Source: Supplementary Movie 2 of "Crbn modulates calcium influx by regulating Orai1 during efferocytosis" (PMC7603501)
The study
The authors ask whether and how Crbn, the substrate-binding part of an E3 ubiquitin ligase, affects the engulfment of apoptotic cells (efferocytosis). They compare phagocytes from wild-type and Crbn knockout mice.

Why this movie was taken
It is part of the work to find which step of engulfment, if any, depends on Crbn. Live bone marrow-derived macrophages were given 6 µm beads coated with phosphatidylserine (PS), the lipid exposed on apoptotic cells, as targets. Top row: wild-type (WT). Bottom row: Crbn-/-. Columns, left to right: CellTracker (green, stains the macrophages), SiR-actin (red, live probe for F-actin) and DIC (transmitted light, grey). Time-lapse confocal; the methods state one image every 20 s for 30 min, starting immediately after beads were added. No clock or scale bar is visible in the first and last frames; bead diameter can serve as scale. Whether both rows share the same timing is not stated.

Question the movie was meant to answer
How does F-actin around PS beads behave over time as macrophages engulf them, and does this differ between WT and Crbn-/- cells?

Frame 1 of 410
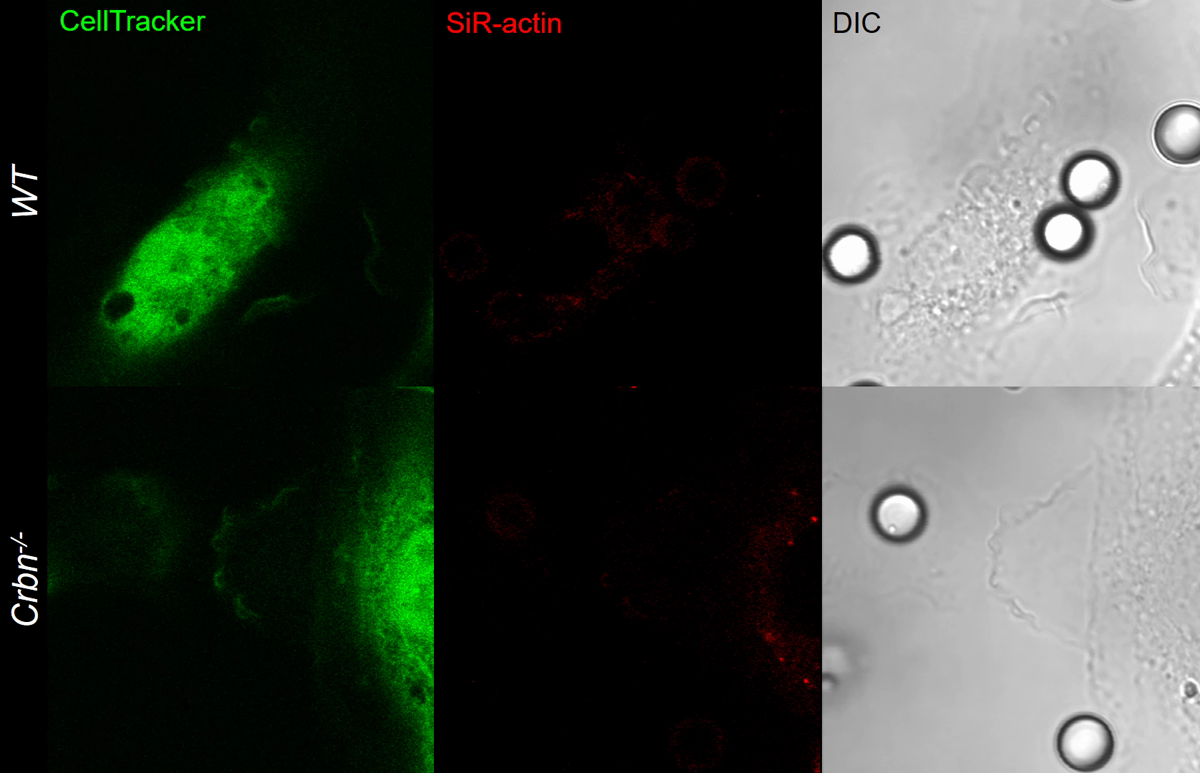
Macrophages clear apoptotic cells by recognising PS, either directly or through bridging proteins. From other work, receptor signalling activates Rac, and Arp2/3 then builds branched F-actin that pushes a membrane cup around the target. Rac must then switch off: in macrophages fed PS beads, loss of F-actin is tied to cup closure and the target being pulled in (PMC10313764). PS beads isolate this response from other corpse signals, so the comparison asks whether losing Crbn alters cup assembly, closure or actin removal.

Neither macrophage shows a convincing phagocytic cup yet. The WT cell has two beads at one edge of its granular body, possibly resting on a thin lamella that reaches out to the nearby ruffles. Its F-actin is mostly scattered puncta and patches, with no strong build-up around either bead. The CellTracker-free holes in its cytoplasm are smaller than the beads, so they are probably vacuoles or macropinosomes. The Crbn-/- macrophage has a dense body and a broad, thin lamella ending in a ruffled margin, with one bead beyond that margin; a faint CellTracker haze leaves contact with another cell uncertain.

Weak SiR-actin rings outline even beads that seem clear of a cell body, so they may be adsorbed probe or optical background. Only brighter, localised accumulation would indicate a cup.

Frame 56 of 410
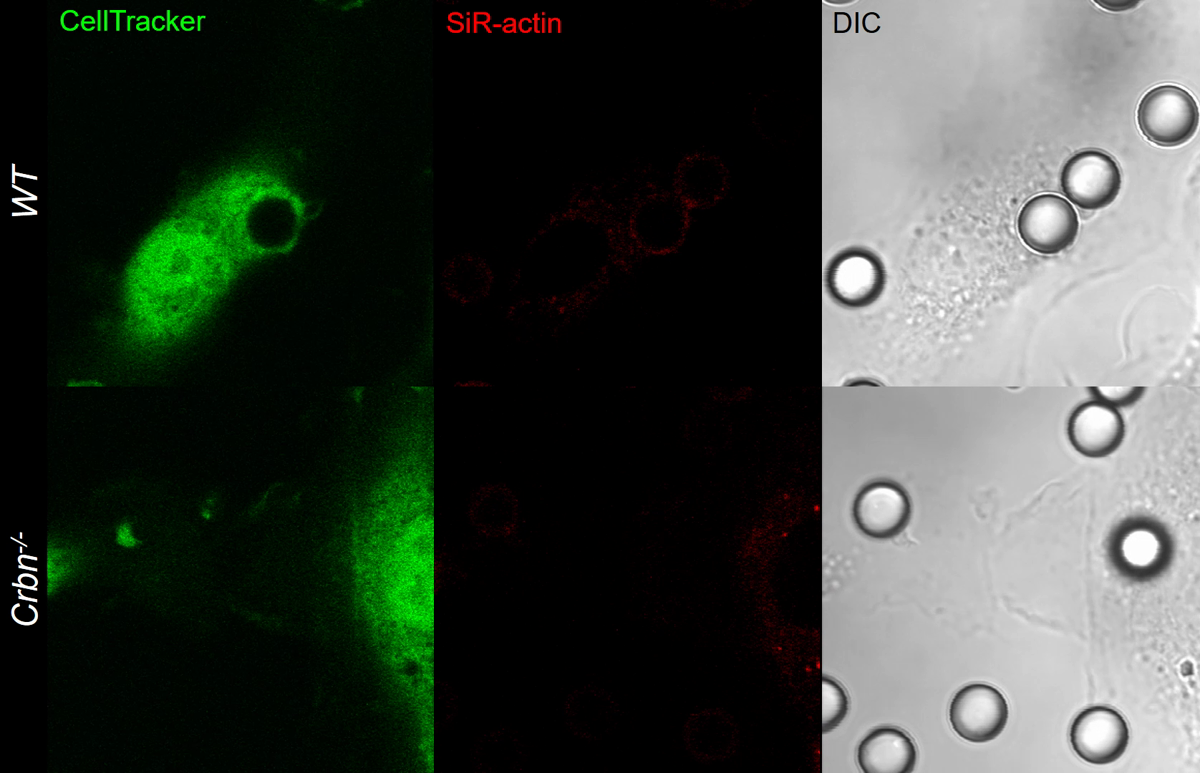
The WT macrophage engulfs one of its two beads. F-actin first concentrates where the bead meets the cell body, within the first minute if playback follows the stated interval, then forms a bright ring around it as a thin CellTracker rim wraps the outer side. This fits PS signalling driving Arp2/3-dependent polymerisation that pushes the cup around the bead, though neither regulator is labelled. The bead also drops into the focal plane, which exaggerates the ring's widening but does not explain the cytoplasmic rim.

By now, cytoplasm surrounds the bead in this section and the actin ring has fallen to less than half its peak in about a minute, suggesting coat disassembly as the cup closed, or nearly closed. A small membrane flap still projects from the outer rim, and a section cannot prove sealing. The neighbouring bead keeps only its faint ring and no cytoplasmic rim of its own, so the response is local to one contact.

The large Crbn-/- macrophage keeps remodelling its lamella, whose ruffled margin meets that of what is probably a second Crbn-/- cell at the field edge; a bead that settles over the large body lies above focus. The second cell makes the first contact with a target: in the last two images a small, bright CellTracker patch appears against its bead, with SiR-actin slightly thicker on that side. This is probably a protrusion starting a cup, still far from enclosure.

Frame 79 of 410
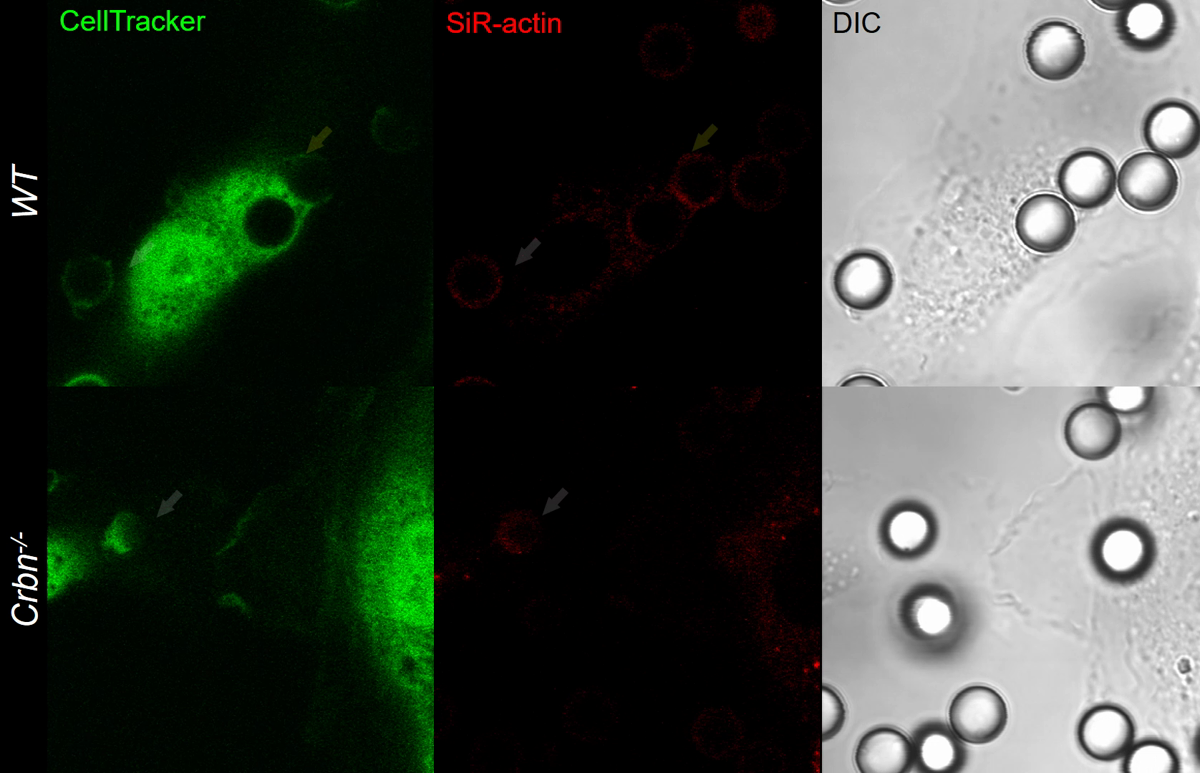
The WT macrophage now begins engulfing its second bead. F-actin brightens first on the side facing the swallowed bead, while the membrane flap on that bead's outer rim lengthens into a thin projection. A faint CellTracker rim then extends around the new target. Probably that flap was the start of the new cup, letting the cell take up touching beads in sequence. The first bead stays enclosed by cytoplasm with only weak actin, which supports coat disassembly after cup closure.

The bead at the cell's opposite side also gains a thin CellTracker rim and a clearer actin ring, though its settling toward focus contributes.

In the Crbn-/- row, the CellTracker patch grows into a crescent against the bead beside the cell at the field edge, with actin enriched there. The bead shifts over this patch and rises, perhaps lifted by the protrusion, so the section shows only part of the cup. Crbn loss therefore does not abolish actin recruitment here; completion remains open.

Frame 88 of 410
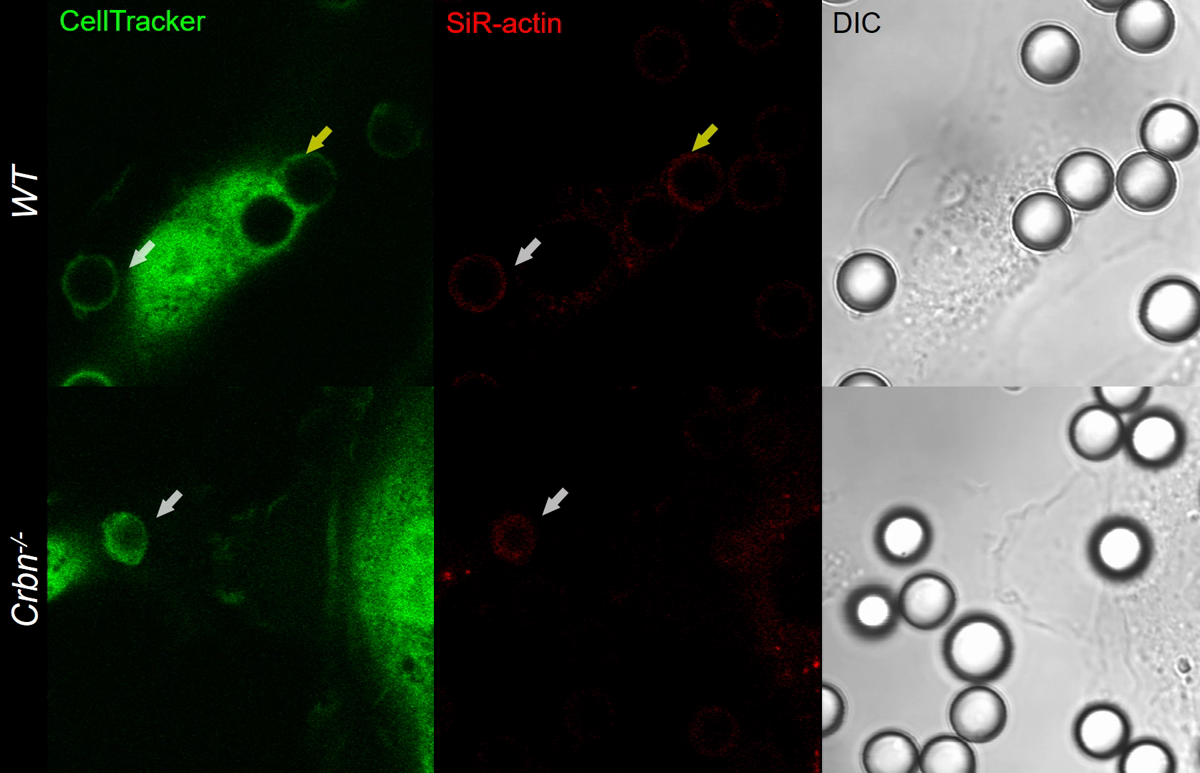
Both genotypes now extend actin-rich cups around PS beads. In the WT macrophage, the CellTracker rim spreads around the outer side of the second bead, and F-actin goes from a patch facing the cell to a more even ring. Polymerisation has probably moved outward with the advancing cup edge. The first bead's actin stays weak, so the cell maintains separate actin states at touching targets. The bead on the opposite side gains a more continuous rim, although a dark gap separates it from the cell body; thin lamella may link them outside this plane.

The Crbn-/- cell turns its one-sided crescent into a nearly complete ring of cytoplasm with actin, and the bead shifts slightly toward the cell body. The ring is narrower than the bead, which still sits above focus, so this section cuts its lower part; slight settling could also open a crescent into a ring. Crbn loss therefore permits cup extension here, but closure and actin removal remain untested.

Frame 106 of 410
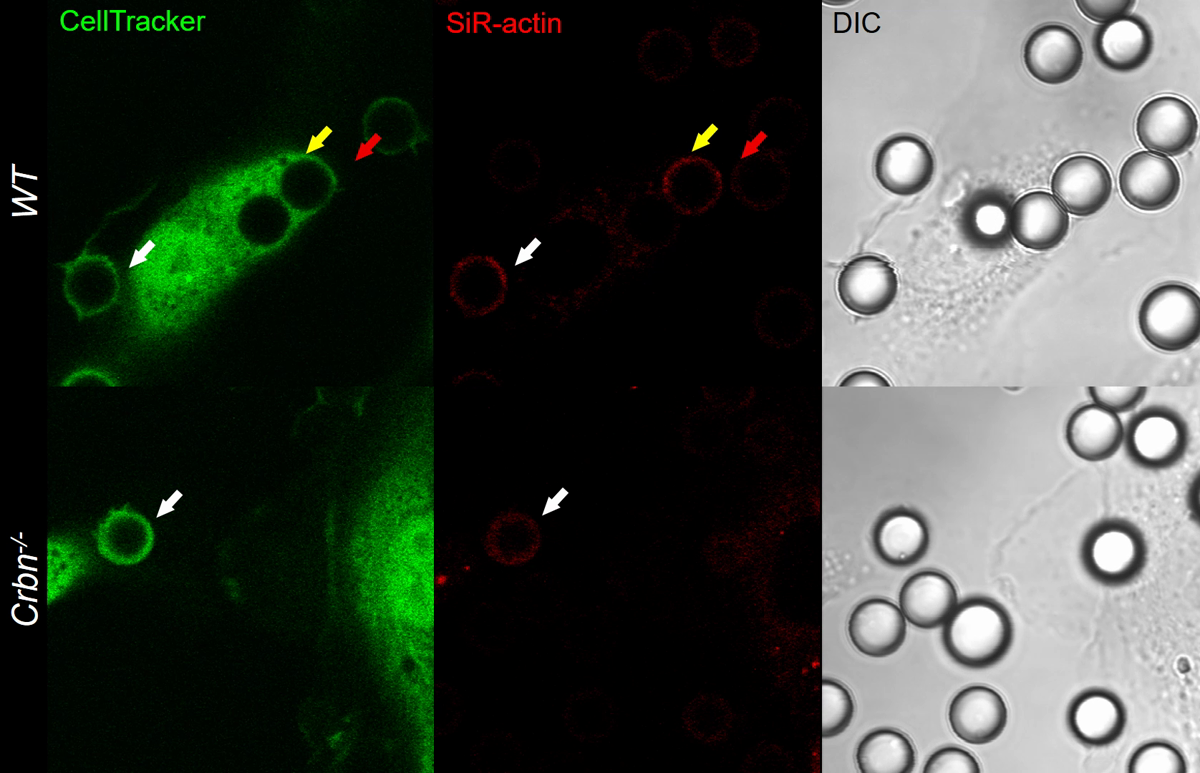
The WT macrophage draws its second bead into the cell body: the thin CellTracker rim thickens, cytoplasm fills in between the two beads, and the cell edge now runs smoothly around both. The second bead shifts slightly inward, opening a gap to the third bead, which shows no clear cup. F-actin peaks around the second bead while it has nearly vanished from the first. This fits a staggered cycle in which each phagosome sheds its coat after enclosure, although sealing cannot be seen in one section. The bead on the opposite side gains brighter actin, a fuller rim and short projections. A thin membrane process now reaches it, supporting a lamellar link. Another bead lands on the cell but lies above focus.

The Crbn-/- macrophage now has a wider, continuous, brighter CellTracker ring around its bead, and the actin opens from a filled disc into a ring without losing strength. The bead has settled toward focus, accounting for some widening, but the cytoplasm now reaches around its broad middle. Actin is still accumulating here, so coat removal has not yet been tested, and brightness alone cannot establish a genotype difference.

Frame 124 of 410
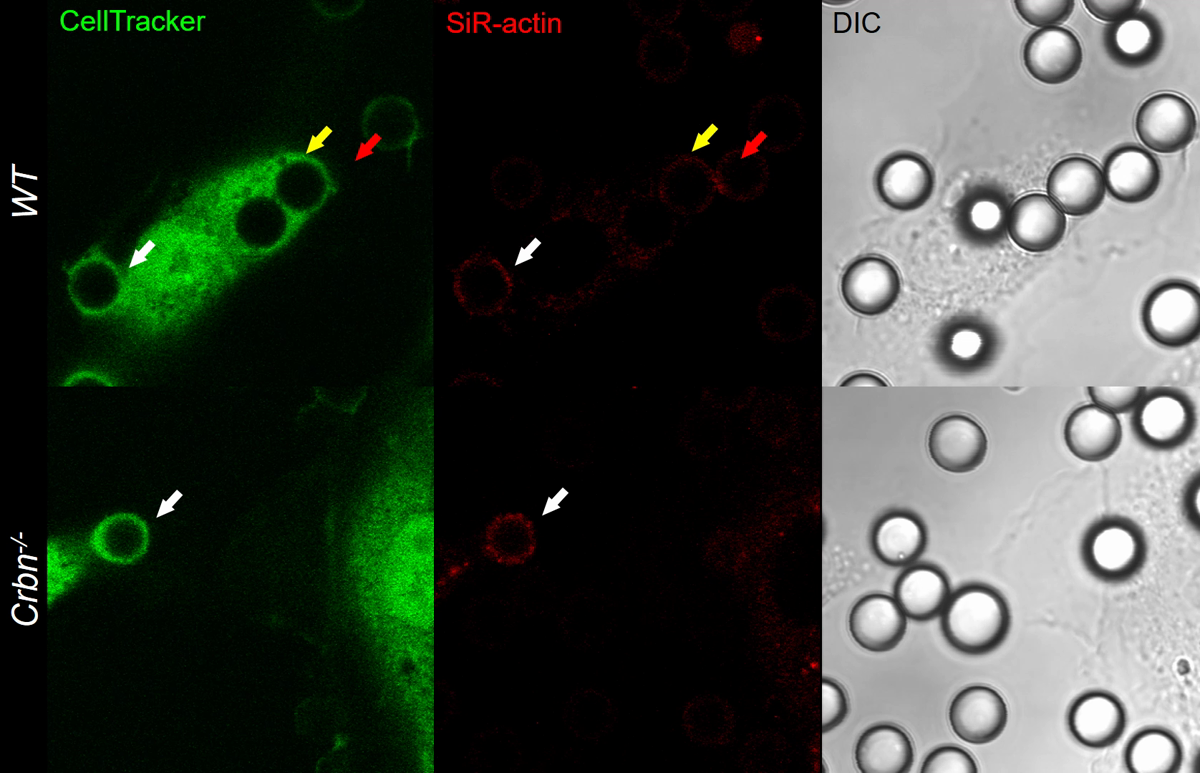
The WT macrophage sheds actin from its second phagosome as it starts on a third target. F-actin around the second bead falls from a bright ring to a weak one while cytoplasm stays around it, repeating the first bead's sequence. The third bead then moves in, rises slightly and touches the second, and F-actin appears at their contact, near a short CellTracker projection. That protrusion may have caught and pulled the bead, though passive drift could have started the contact. On the opposite side, cytoplasm fills the gap between cell body and bead, and that bead's actin ring becomes dimmer and patchier, consistent with early coat removal.

The Crbn-/- macrophage thickens the cytoplasm on the cell-facing side of its bead, strengthening the link to its body. Its actin ring does not fade but becomes brighter and more punctate. This cup is probably still assembling or contracting; because it began later and still sits higher, persistent actin here does not yet show delayed disassembly.

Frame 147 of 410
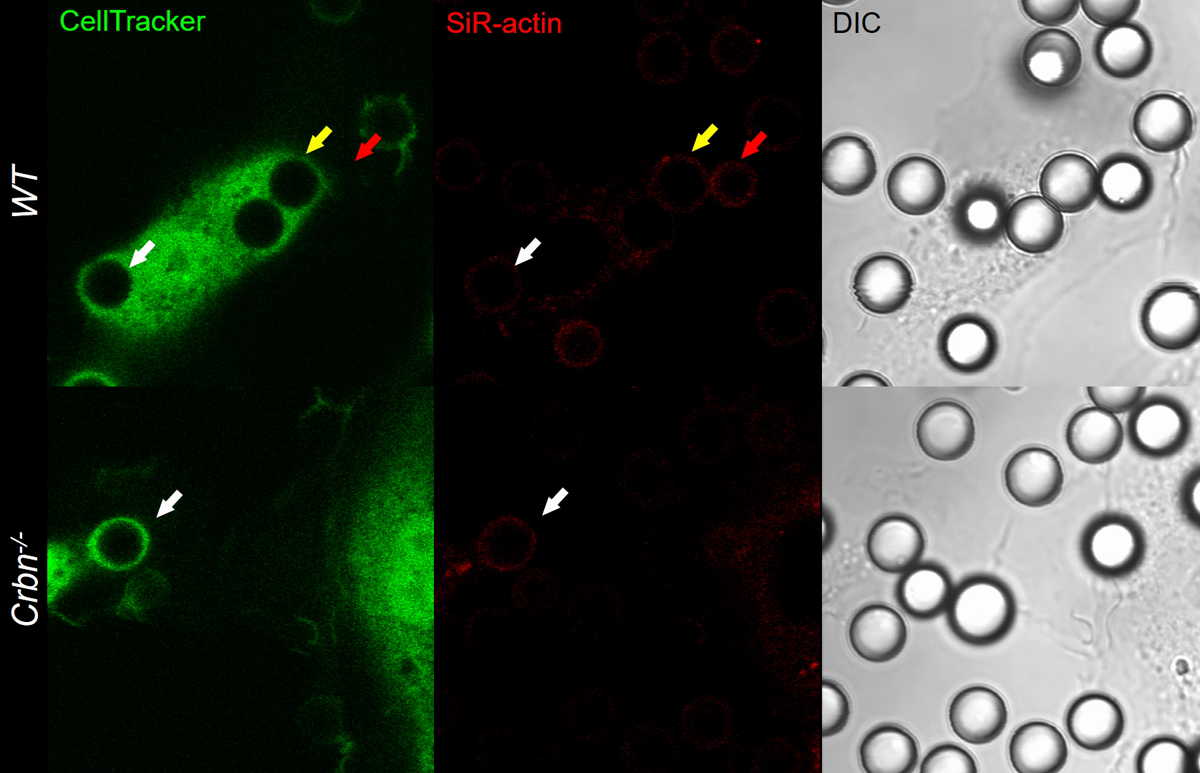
The WT macrophage brings cytoplasm all the way around the bead on its opposite side in this section and strips most of its actin. The F-actin ring falls to less than half while cytoplasm thickens around the bead and draws it into the cell body, the third time this cell links wrapping with coat loss; whether this cup sealed cannot be seen. At the third bead in the touching row, actin spreads from the contact into a full ring, but the bead rises and no CellTracker rim appears, so its cup is unconfirmed. The bead settling beside the cell also gains a bright SiR-actin ring without visible cytoplasm; thin lamella may be too dim to detect, so actin rings alone do not prove engulfment.

The Crbn-/- macrophage now dims actin around its bead while keeping a bright CellTracker ring. Settling widens the section and may contribute, but coat removal has probably begun despite Crbn loss. It also extends a faint cytoplasmic crescent under the neighbouring bead, which rises, with weak actin there: probably a new cup.

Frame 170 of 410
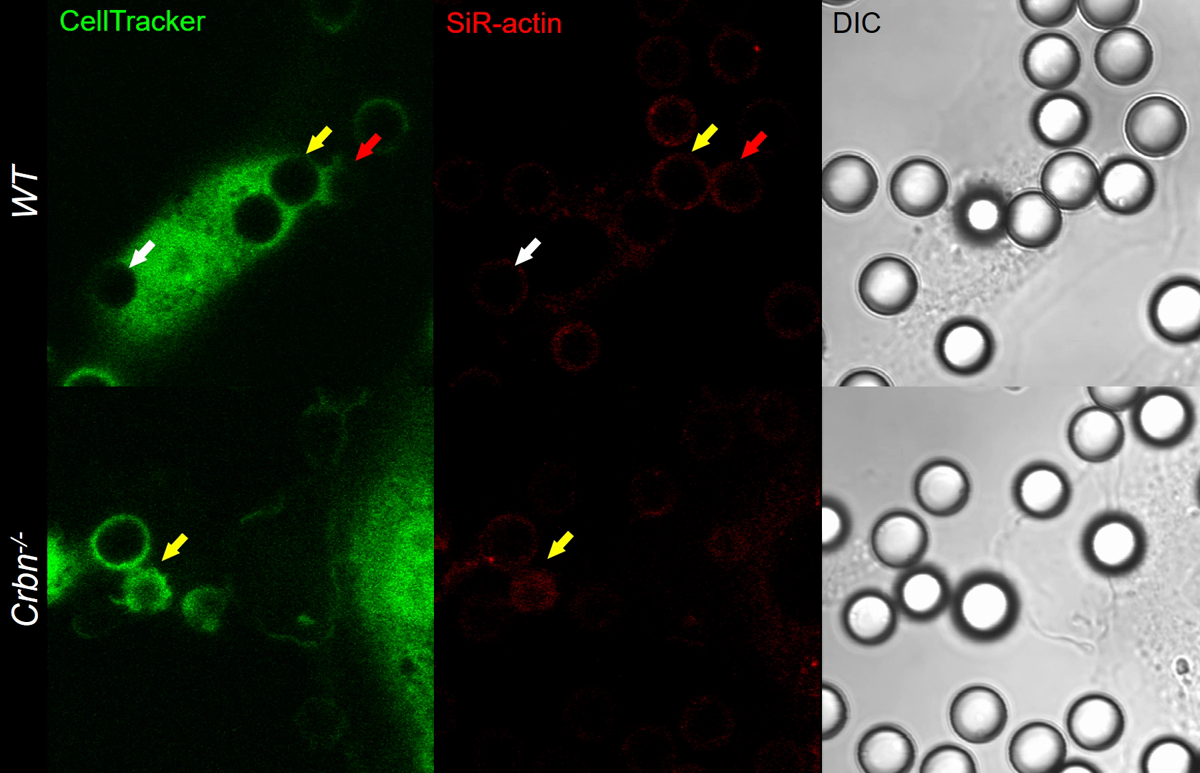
The Crbn-/- macrophage now takes on beads in sequence while shedding actin from its first cup. The crescent under the second bead grows into a bright CellTracker ring with strong F-actin, whereas the first bead keeps its cytoplasmic ring with only weak actin. That supports coat removal without Crbn. A new CellTracker crescent then appears late against the next bead in the row, with little actin; probably the fresh cup gave the membrane a bridge to it. Both targets are cut near their poles rather than their middles, so closure cannot be judged.

The WT macrophage extends a forked cytoplasmic process from its second phagosome onto the near side of the third bead, so a cup is now likely there; settling widens its actin ring. As the fork forms, the second phagosome's outer cytoplasmic rim thins to a gap, and F-actin then brightens all around that bead at the end of the interval, so it was probably never sealed, or is being rewrapped. Cytoplasm also fades from the outer side of the bead at the opposite end while actin stays weak. A newly landed bead quickly gains a bright SiR-actin ring without visible cytoplasm, again showing that rings alone are ambiguous.

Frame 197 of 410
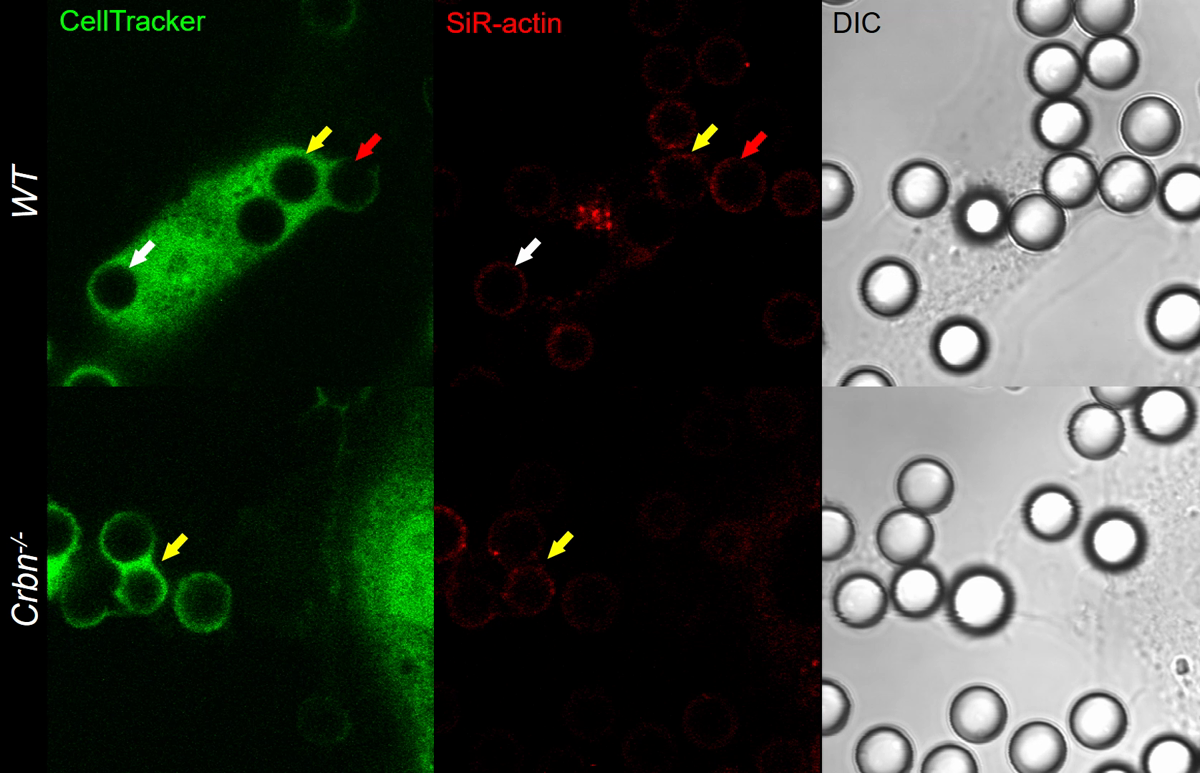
The WT macrophage now works on several targets at once. Its forked process spreads around the third bead as a thin, nearly complete CellTracker rim with a stronger F-actin ring, confirming the suspected cup. The second phagosome regains a thick outer rim while its renewed actin ring turns punctate and begins to fade. Cytoplasm also returns to the outer side of the bead at the opposite end, so the earlier fading was probably temporary thinning or a change of plane. A cluster of bright actin puncta builds up within the cell body, directly beneath the bead sitting high on it, some six minutes after that bead landed. This is probably the base of a cup rising from the dorsal surface; podosome-like actin puncta occur in phagocytic cups in other work (PMC8585483).

The Crbn-/- macrophage spreads its late crescent into a full CellTracker ring around the third bead, with weak actin, and gains rings around further beads, one at the field edge with strong actin. Cytoplasm thickens between the first two beads. The second bead's actin changes from a bright disc into a thinner, dimmer ring as the section moves from near its pole toward its middle, so this dimming is not good evidence of coat removal. Closure remains unproven.

